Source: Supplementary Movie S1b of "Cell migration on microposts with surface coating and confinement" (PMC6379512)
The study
The authors make arrays of silicone (PDMS) microposts, vary the gap between posts, where the adhesive protein fibronectin is coated, and whether a cover is placed above, and compare the shape and movement of MC3T3-E1 osteoblastic cells on them.

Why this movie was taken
It is one of a set comparing coatings and post spacings without a cover. Here, by the file name and text, fibronectin coats the posts all over, including the sidewalls, and the edge-to-edge gap is 3 µm. Posts are 3 µm in diameter, 13.4 µm tall, in a hexagonal array. It is a single bright-field view from above, with no fluorescent marker. The blue dot or line is most likely the cell position tracked by hand in ImageJ. The methods give one image per minute for 6 h with a 20× lens for tracking; the file has 57 frames, so the time per movie frame is unsure. No clock or scale bar is seen in the frames supplied.

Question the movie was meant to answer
How do cell shape, protrusions and position change over time on fully coated posts with this spacing?

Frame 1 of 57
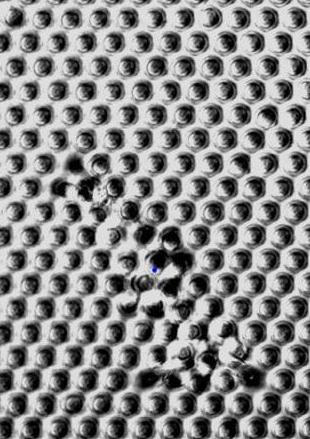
An MC3T3-E1 cell, an osteoblast precursor-like line, is gripping a forest of flexible silicone posts whose tops and sidewalls all carry fibronectin. On such a surface, integrins bind fibronectin and link it to actin. Actin polymerisation pushes protrusions toward new posts, while myosin pulls on the attached ones and must release the rear for the cell body to advance. With 3 µm gaps and adhesive sidewalls, the cell can bridge across the tops or sink between posts and hold their sides, and this sidewall grip might anchor it and slow migration. The movie tests how this shapes its protrusions and displacement.

At the start, the cell is already spread and elongated, disturbing the otherwise regular array along a diagonal about ten post spacings long, or roughly 60 µm. The tracked point marks its central body. One narrow arm reaches away to a small cluster of posts, while the opposite end broadens and splits toward several posts, so neither end is yet clearly the front. Dark, blurred posts at both extremities are probably bent by traction or covered by cell material; bright-field contrast cannot separate these, nor show how deep the cell sits. I read this as one cell, though a second touching cell is not excluded.

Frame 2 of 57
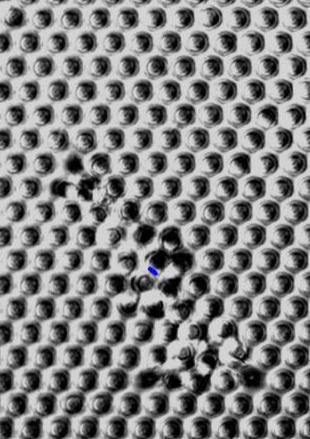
The cell holds its ground over this interval: the narrow arm, central body and forked opposite end occupy essentially the same posts, so neither end has let go. The tracked position has lengthened into a short streak of 1–1.5 µm, far less than one 6 µm post spacing and within what hand placement could produce, so I would not call it migration.

The active place is the far end of the narrow arm. The strongest change is on a post in the next row beyond the tip, whose edge facing the arm becomes streaked while its position holds. Thin cell material, perhaps a probing protrusion, may already be touching it. Behind the tip the speckled patch also rearranges and one dark post changes outline, probably local membrane and actin remodelling. The first frame is sharper throughout, but these changes exceed that difference, whereas those in the body and fork do not. Holding at both ends while only a tip changes would fit a cell whose opposing pulls are roughly balanced, but a single interval cannot show whether sidewall adhesion is what restrains it.

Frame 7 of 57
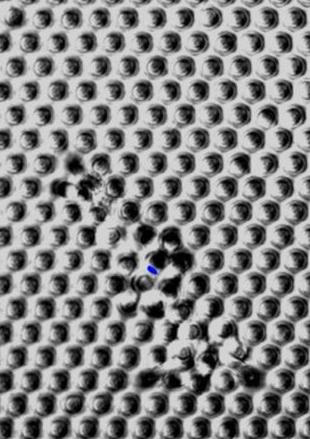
The cell stays anchored at both ends while membrane keeps remodelling within the narrow arm. Its body and forked end still hold the same posts, and the tracked centre moves by well under 1 µm, so there is no net migration.

Near the arm's tip, the fine, speckled material between the dark post and its neighbours is rearranged from frame to frame. By now it lies more along the side of that post facing the cell body, and the post's dark outline has become broken and streaked. This is probably ruffling or small protrusions driven by actin turnover, perhaps with slight changes in how the post is bent. The outermost dark posts stay in place, so this activity neither captures a new post nor frees an old one.

Persistence across several frames strengthens the picture of an active but held cell. Firm sidewall adhesion could explain it, but so could weak polarity, with neither end dominating; these images cannot tell them apart.

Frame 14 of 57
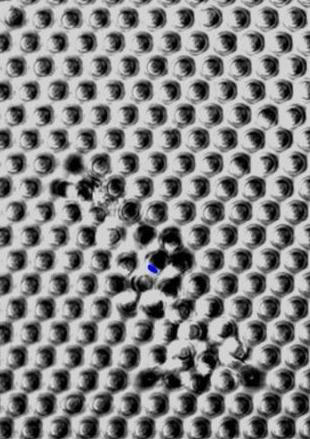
The cell remains stalled, but its arm briefly reaches across to a post in the next row without gaining a lasting foothold. At the start of the interval a thin dark strand spans the gap from the arm's outermost dark post to that next-row post and darkens its near edge; a frame later only a curved remnant is left, and by frame 10 the gap is clear. The next-row post shifts by no more than about 0.1 µm, so there is no sign that it was pulled hard. This would fit a thin, actin-driven protrusion whose integrin adhesions fail to mature before it withdraws. A fainter wisp shows beside the same outermost post near the end.

Behind the tip, the speckled material keeps rearranging, and some now lies nearer the cell body, beside a post whose outline has become more ringed. That might be membrane or cytoplasm shifting along the arm, but it has not drawn the body forward. The body and forked end keep the same posts, and the track does not lengthen. Protrusive activity is therefore clearest in the arm, yet still uncoupled from net movement, and the opposite end shows no sign of release.

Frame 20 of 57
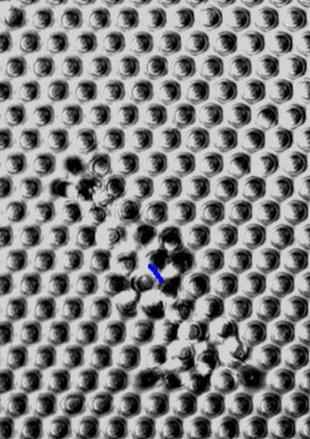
The cell still holds both ends, while the track and one post at its flank both begin to change. The track lengthens abruptly at frame 18, by about 2–3 µm toward the forked end or less than half a post spacing, then stays put. Over the same frames a cup-shaped dark post on the body's flank gradually becomes paler and ringed, which could reflect altered bending or cell material shifting over it. A small displacement of the nucleus or cell body, pulled by actomyosin, could link the two. However, the post changes gradually while the track jumps in one frame, and neither end releases, so a change in where the centre was marked by hand is at least as likely. I would not count it as a migration step.

The arm remains the most active region. Its speckled material, earlier trailing back to the ringed post nearer the body, now lies more compactly beside the dark tip posts, and that post's rings have faded. This weakens my suggestion that material was moving bodyward; back-and-forth ruffling fits better. Grey material also starts to show between the outermost dark post and its ringed neighbour, perhaps a thin membrane sheet, but no new post is clearly captured.

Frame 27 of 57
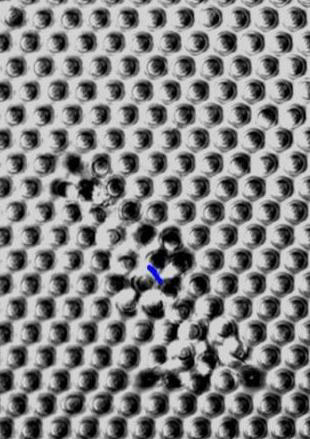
The cell remains held at both ends, with its membrane activity concentrated at the arm's tip and no advance of the body. Around one outermost dark post, the compact outline loosens early in the interval. Faint grey material appears on its outer side, and the gap to the adjacent ringed post, which began to grey earlier, is now clearly filled and stays so. This could be a thin lamella or membrane sheet spreading sideways between posts the arm already contacts, though a small change in post tilt or focus could also blur the edge. It does not clearly secure a post in the next row.

The speckled patch keeps changing shape in place, consistent with continued ruffling. The body is not entirely quiet: the cup-shaped post on its flank goes on turning paler and ringed, a steady change that is nearly complete by the end. Cell material spreading over that post or a slow change in its bending could do this. The membrane between body and fork also reshapes more than before, yet the fork's outer posts stay put. The track has not lengthened since frame 18, which further weakens the idea that it began a migration step.

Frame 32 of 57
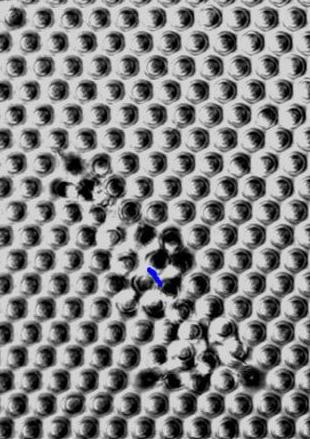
The arm keeps probing outward from one of its outermost dark posts, heading for the same next-row post that a strand reached briefly around frame 8, so the probing now seems to have a preferred direction. A thin streak appears beside that next-row post in the second frame of the interval, gives way to a diffuse grey haze, and is a sharper thin line again by the end. This fits a filopodium-like, actin-driven protrusion that extends, collapses or moves out of focus, and re-forms. The line reaches the near edge of the next-row post, but that post does not shift, so there is no sign that adhesion there is bearing traction.

Grey material still lies between the dark post and its ringed neighbour, making the thin sheet I suggested more plausible. The speckled patch goes on ruffling in place. The body, forked end and track show no net shift, so repeated probing still does not become migration.

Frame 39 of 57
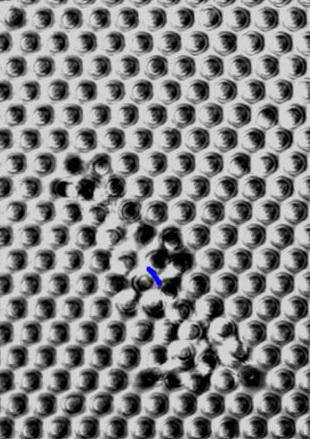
The cell appears to withdraw its outward probe without gaining a foothold. The thin line beyond the arm's outermost dark post breaks into grey haze, remains as a faint trace for a few frames, then is absent from the last three, leaving that post with a compact, smooth outline. This fits a filopodium-like protrusion whose actin support is lost before adhesions can mature, though it may instead have moved out of focus. The next-row post keeps its regular outline, so the preferred direction I noted has not led to capture.

Behind the tip, the speckled patch keeps reshaping and is much sparser by the end, with faint strands nearer the body. Ruffling may be easing there, but the patch has thinned and returned before, so this is not yet a lasting change. The arm still holds its dark posts and the forked end stays put, so losing the probe has not triggered retraction of the arm. In the last frame two posts beside the body change outline together, which may mean that tension under the body is starting to redistribute.

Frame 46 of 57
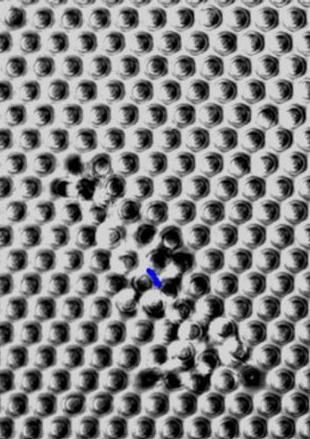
The cell keeps its grip and does not travel, but the posts where the arm meets the body change, probably because tension is being redistributed. The pale cap of one post at the arm side of the body moves about 0.4–0.5 µm toward the arm and stays there, while neighbouring posts under the cell shift the same way by only 0.1–0.2 µm and cell-free posts do not. If that post had been bent toward the body, myosin pull on it may have relaxed; a stronger outward pull from the arm, or cell material sliding over it, would look similar. The ringed post nearby also loses its rings and becomes more evenly dark.

In the arm, no thin line re-forms beyond the outermost dark post, so the lost probe has not been replaced. The membrane behind the tip gathers into a smoother, pale patch with small dark specks along its bodyward edge, and the adjacent dark post takes on a lobed outline. This probably reflects ruffles or small folds driven by actin turnover, continuing at a somewhat lower level than before. Grey material stays between the outermost posts, which supports a lasting thin sheet there. Neither end releases.

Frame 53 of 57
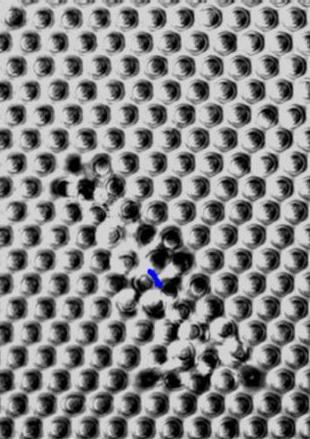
The cell stays anchored with no net migration, and its arm keeps reworking the membrane just behind the tip, though more quietly than earlier. Dark specks spread through the pale patch early in the interval, then collect at its bodyward edge beside the next post, leaving a smoother, rounder patch through the later frames. Actin-driven ruffles folding back toward the body would fit this, and a small bleb or a fluid-filled pocket is also possible, but bright field cannot tell which. Similar bodyward shifts have reversed before, so I would not read this as sustained transport or as the arm starting to retract.

The adjacent dark post loses the lobed outline I noted and ends compact, so its grip has not clearly changed. Grey material persists between the outermost posts without capturing a new one, and nothing probes beyond them. Where the body joins the fork, dark material between two posts opens into a pale slit from about frame 49 and stays open, probably as membrane there refolds. The post at the arm side of the body keeps its shifted cap. The fork's outer posts stay put and the track does not lengthen, so membrane activity remains uncoupled from movement.

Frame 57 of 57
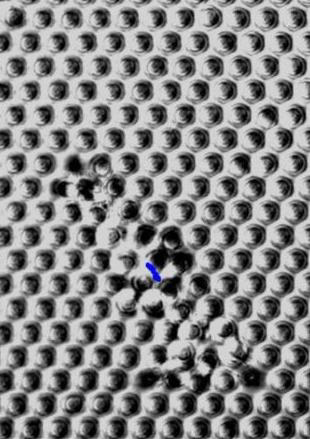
The cell ends the movie still held at both ends, with its arm remodelling but not advancing. The smooth patch behind the tip changes shape through the interval and breaks up in the last frame, when dark specks and folds cut across it and the adjacent dark post becomes lobed again. This favours continued actin-driven ruffling over a lasting fluid-filled pocket, though a bleb being reabsorbed remains possible. A short grey hook shows on the outer side of the outermost post around frame 55 and is gone by the end, probably a small renewed probe, while grey material stays between the outermost posts.

The whole tracked streak sits about 1 µm nearer the arm. Because its older end moves too, this is probably a marking or alignment effect rather than migration.

Across the movie, protrusions turn over without a lasting new hold or visible rear release, even as posts under the body shift slightly. Strong sidewall adhesion could explain this, as could weak polarity. A pause before release is also possible: between double-sided post arrays, an MC3T3-E1 cell that had elongated showed little movement of its centre while traction built at both ends, until the rear let go (PMC9061871). Other coatings and spacings, and more cells, are needed to separate them.

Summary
An MC3T3-E1 cell moves by pushing out actin-driven protrusions, fixing them to fibronectin through integrins, pulling with myosin and releasing its rear. Here protrusion continued, but no lasting new hold or rear release was visible.

In frame 1 the cell already spanned about 60 µm, with a narrow arm at one end and a fork at the other. Through frame 57 both ends kept essentially the same posts. Material near the arm's tip rearranged throughout, probably by membrane ruffling, and more quietly after about frame 40. At frame 8 a thin strand briefly reached a post in the next row; around frames 22–36 haze and a thin, filopodium-like line reached toward the same post, then vanished without visibly bending it. From about frame 16 grey material, perhaps a thin sheet, filled the gap between two outer posts and stayed. Posts beside the body changed too: one at its flank turned paler and ringed over frames 14–27, and the cap of one at its arm side moved about 0.4–0.5 µm toward the arm over frames 38–46.

The tracked centre shifted 2–3 µm at frame 18, less than half a post spacing, possibly through hand marking. The whole track ends about 4 µm from its start. Elapsed time is uncertain, so frame numbers are the only safe timing.

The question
The movie answers partly. For this cell, overall shape stays elongated and almost fixed, as frames 1, 14, 27, 46 and 57 show. Protrusions change mostly at the arm: outward probing is clearest at frame 8 and around frames 22–36, nearly absent in frames 38–53, and returns briefly near frame 55. Position changes little. The one abrupt track shift, at frame 18, falls within the slow change of the flank post, but neither end releases, so I do not count it as migration.

The movie cannot show that sidewall fibronectin or the 3 µm gap causes this stalling. It follows one cell, without a matched comparison, a reliable clock or a view of its depth between posts. It may also have caught a pause: an elongated MC3T3-E1 cell between double-sided post arrays hardly moved its centre while traction built at both ends, before its rear let go (PMC9061871).

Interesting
1. Probing is confined to the arm, while the fork's outer posts stay quiet, although membrane where the fork joins the body is reshaped, most clearly from about frame 49. The cell may be partly polarised, with actin activity greatest at one end yet unable to pull the other free. I am fairly confident of the asymmetry in this cell, but not of its cause. Live actin and Rac activity reporters could test it.

2. Thin probes head repeatedly for the same next-row post and reach its edge, then disappear without visibly loading it. Their adhesions may fail to mature, or contact may be too brief. Confidence is moderate, because focus could mimic the fainter ones. Confocal imaging of labelled membrane and paxillin would show contact and adhesion lifetime.

3. Blurred, dark posts persist at both extremities while a post at the arm side of the body shifts around frames 38–46, just after outward probing stops. Tension might be redistributing inside a cell still stretched between stable holds, although cell material sliding over posts could look the same. Confidence is low. Fluorescent post tops and bases would measure bending; a myosin inhibitor should relax them if traction is responsible.

